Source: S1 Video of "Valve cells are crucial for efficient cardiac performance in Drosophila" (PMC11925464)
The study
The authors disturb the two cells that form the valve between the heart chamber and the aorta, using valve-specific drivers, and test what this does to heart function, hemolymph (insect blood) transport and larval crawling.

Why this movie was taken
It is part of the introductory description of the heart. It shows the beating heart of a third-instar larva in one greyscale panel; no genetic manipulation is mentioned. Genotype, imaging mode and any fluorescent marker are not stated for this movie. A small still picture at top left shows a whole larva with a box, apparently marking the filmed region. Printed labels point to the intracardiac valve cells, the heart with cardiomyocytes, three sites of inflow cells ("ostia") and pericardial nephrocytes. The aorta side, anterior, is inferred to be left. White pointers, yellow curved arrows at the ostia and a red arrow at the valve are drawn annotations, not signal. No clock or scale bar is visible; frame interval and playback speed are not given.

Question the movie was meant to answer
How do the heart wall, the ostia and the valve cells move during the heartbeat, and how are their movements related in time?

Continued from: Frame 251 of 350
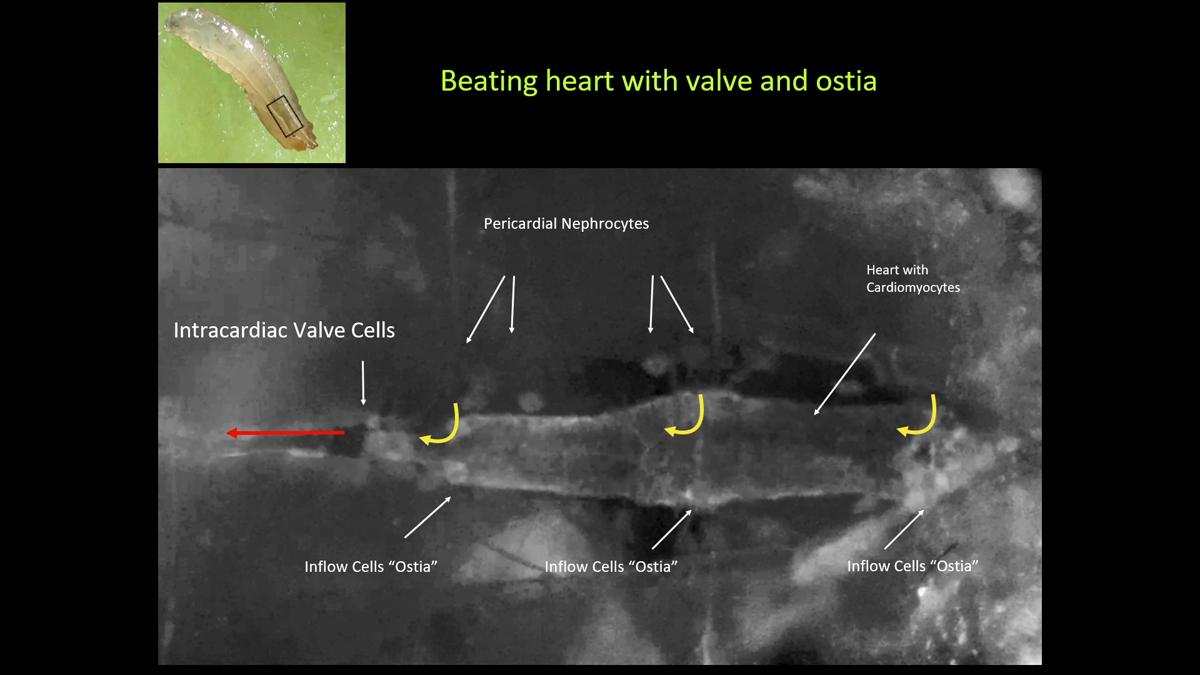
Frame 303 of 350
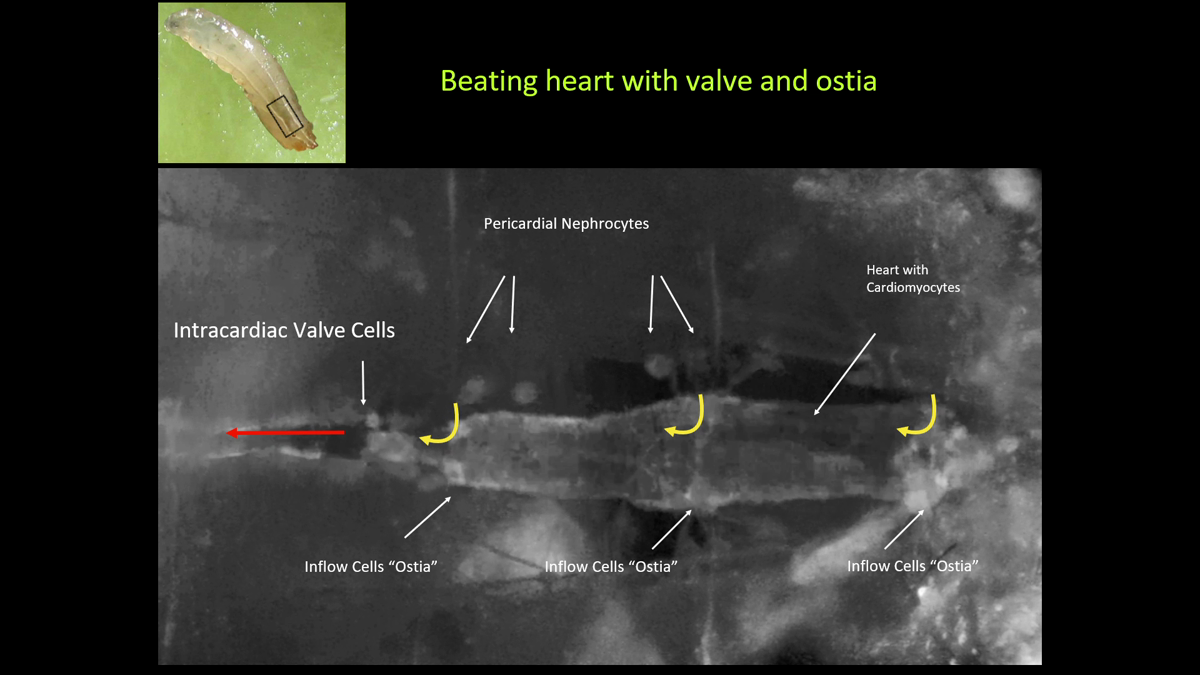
The heart is refilling with the outlet closed again after four more contractions, about 13 frames apart, so the faster rhythm holds and pump and valve remain locked together. The cardiomyocytes hold a wide chamber, collapse it abruptly, keep it narrow briefly and then recover most of its width quickly. In the squeeze just before, the valve cells parted at frames 298–299 and left a dark channel between heart and aorta; by frame 302, with the wall only beginning to widen, they had closed it with a compact oval plug.

The aorta now shows two thin walls enclosing a dark lumen just ahead of this plug, and those walls move opposite to the heart's. They spread to nearly twice their separation while the chamber is narrow, then draw together as it refills. Because the two walls move apart from each other, a sideways shift cannot explain this; aortic filling by ejected hemolymph is the simplest reading, with flow itself unresolved.

At the anterior ostia, the inflow cells thicken and point inward during each squeeze; in the wide chamber one of them becomes a thin oblique flap with a dark cleft behind it. This fits a lip that swings with the beat, but no passage to the body cavity is seen.

The fine branched strands near the middle ostia crowd together as the wall contracts and spread again as it relaxes. They therefore probably lie on or in the heart wall, perhaps as tracheoles or muscle fibres, which remains a guess.

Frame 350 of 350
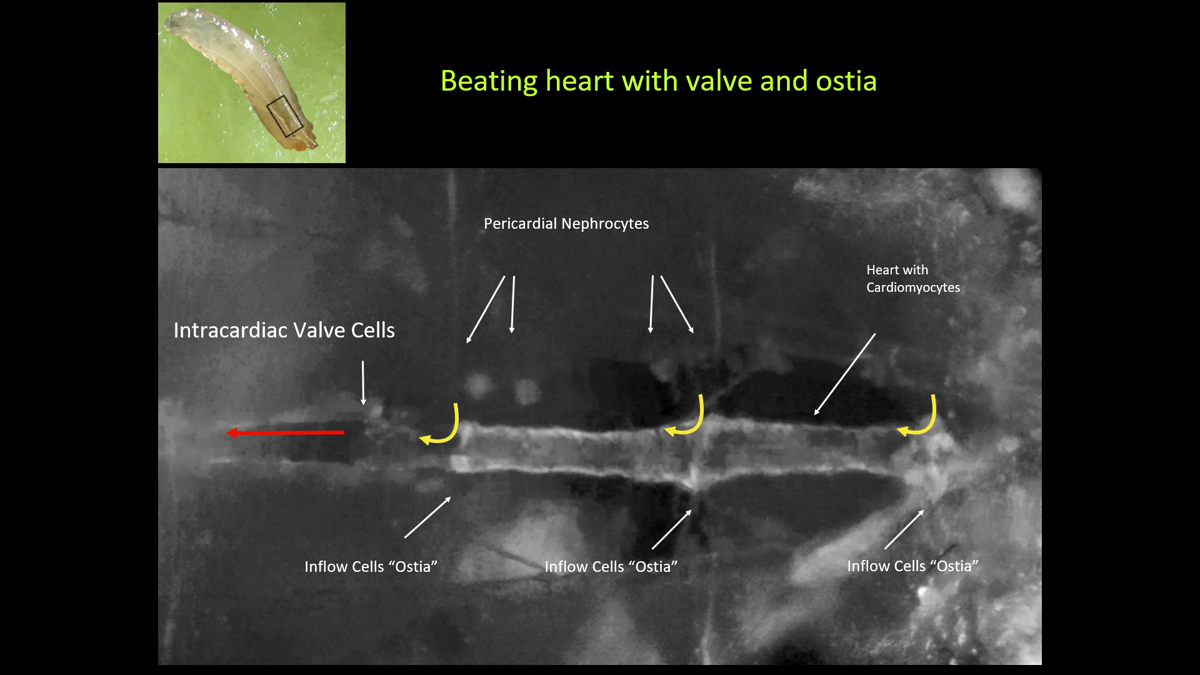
The heart ends the movie early in another systole, with the outlet open as in the squeezes before it. The cardiomyocytes have shortened the wall into a narrow, dense tube, though not yet to its minimum, while the compact plug of valve cells seen during refilling has thinned and then parted into faint strands with a dark channel between them. Just ahead, the aorta's dark lumen is longer and its walls stand farther apart, although the chamber is narrowing. This opposite change also occurred in the preceding beat, at frames 337–340, when the aortic walls spread to about twice their relaxed separation and came together again as the heart refilled. It fits hemolymph leaving the heart and distending the aorta, but flow itself is unresolved.

The preceding beat keeps the order: contraction with valve parting, a brief hold in which the plug re-forms, fast refilling, then valve thinning as the chamber becomes full. The thinned cells still bridge the outlet until the wall begins to contract, so the valve probably flattens in late filling, opens with ejection and closes just before refilling. The ostial cells narrow with the wall, but their opening and closing remain unproven.

The anterior pericardial nephrocytes move inward with each squeeze, about two fifths as far as the adjacent wall, so they are coupled to it but only partly.

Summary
The larval heart is a muscular tube that probably fills through ostia and ejects forward through a two-cell valve into the aorta. Over 350 frames its cardiomyocytes contracted abruptly, held briefly and relaxed quickly 24 times, counting the last, incomplete squeeze. Frames 1–7 show a wide diastolic chamber in which the valve cells, first compact, thin to a rim. Contraction starts at the rear at frame 10 and is general by frame 12; across all beats the rear leads the front by about half a frame. The rim breaks up at frame 13 and tissue regathers in the outlet by frames 14–15. The valve cells form a plug during refilling (frames 76, 190, 251 and 303), thin as filling ends (frame 131), and part during squeezes (frames 117, 134, 186, 246, 299, 338 and 350).

Rhythm and filling change. Narrowings come every 12–16 frames at first, every 16–18 around frames 97–215, and every 12–14 thereafter. Contraction and hold keep nearly the same length, so the rate changes through the relaxed phase. The front of the relaxed chamber becomes 15–20% narrower near frame 69 and widens again after about frame 230. About every fifth frame is a repeat, so single times are good to about one frame, and no rate in seconds can be given.

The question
The movie answers this for wall and valve. The valve cells thin about three frames after the wall's half-relaxation, when the chamber is about 97% refilled (frames 5 and 131), but still meet at the aortic end. They part within about a frame of the wall's fast shortening, leaving a dark channel continuous with the aorta that is clear from about frame 98 onward. They close it about 4.5 frames after contraction starts, just before the wall widens. The aortic lumen grows during each squeeze and shrinks during refilling. This supports flattening in late filling, opening with ejection and closure before refilling, the arrangement described in other work (PMC13156796), although moving hemolymph is not resolved. Ostial cells narrow with the wall, and at the anterior ostia one lip changes from an oblique flap in the wide chamber to a thick inward mass in systole. No inflow passage is seen, so ostial opening times remain unanswered.

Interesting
1. Valve thinning follows the end of filling and does not anticipate the next squeeze. Its delay after relaxation stays near three frames whatever the beat length, while its lead over the next contraction stretches from about 3 to 9 frames in slower beats. The final filling pressure or a fixed active response to the previous beat could both explain this. Confidence in the timing is good, in the cause low. Calcium imaging of valve cells and cardiomyocytes, with valve-specific silencing, would separate them.

2. The aorta widens as the heart narrows. In late beats its wall separation nearly doubles during systole, then falls as the heart refills (frames 298–305 and 337–344). The aorta probably takes up ejected hemolymph behind a valve that then closes. Its walls move apart, so simple sideways motion is excluded, but depth changes are not. Tracked particles and imaging at several depths would test it.

3. Faster beats accompany wider relaxed chambers, both early and after about frame 230. Stretch, hemolymph load or larval movement might change both. The rate change is secure; the width change is less so, because the focal plane also appears to shift. Controlled stretch or volume loading would test this.

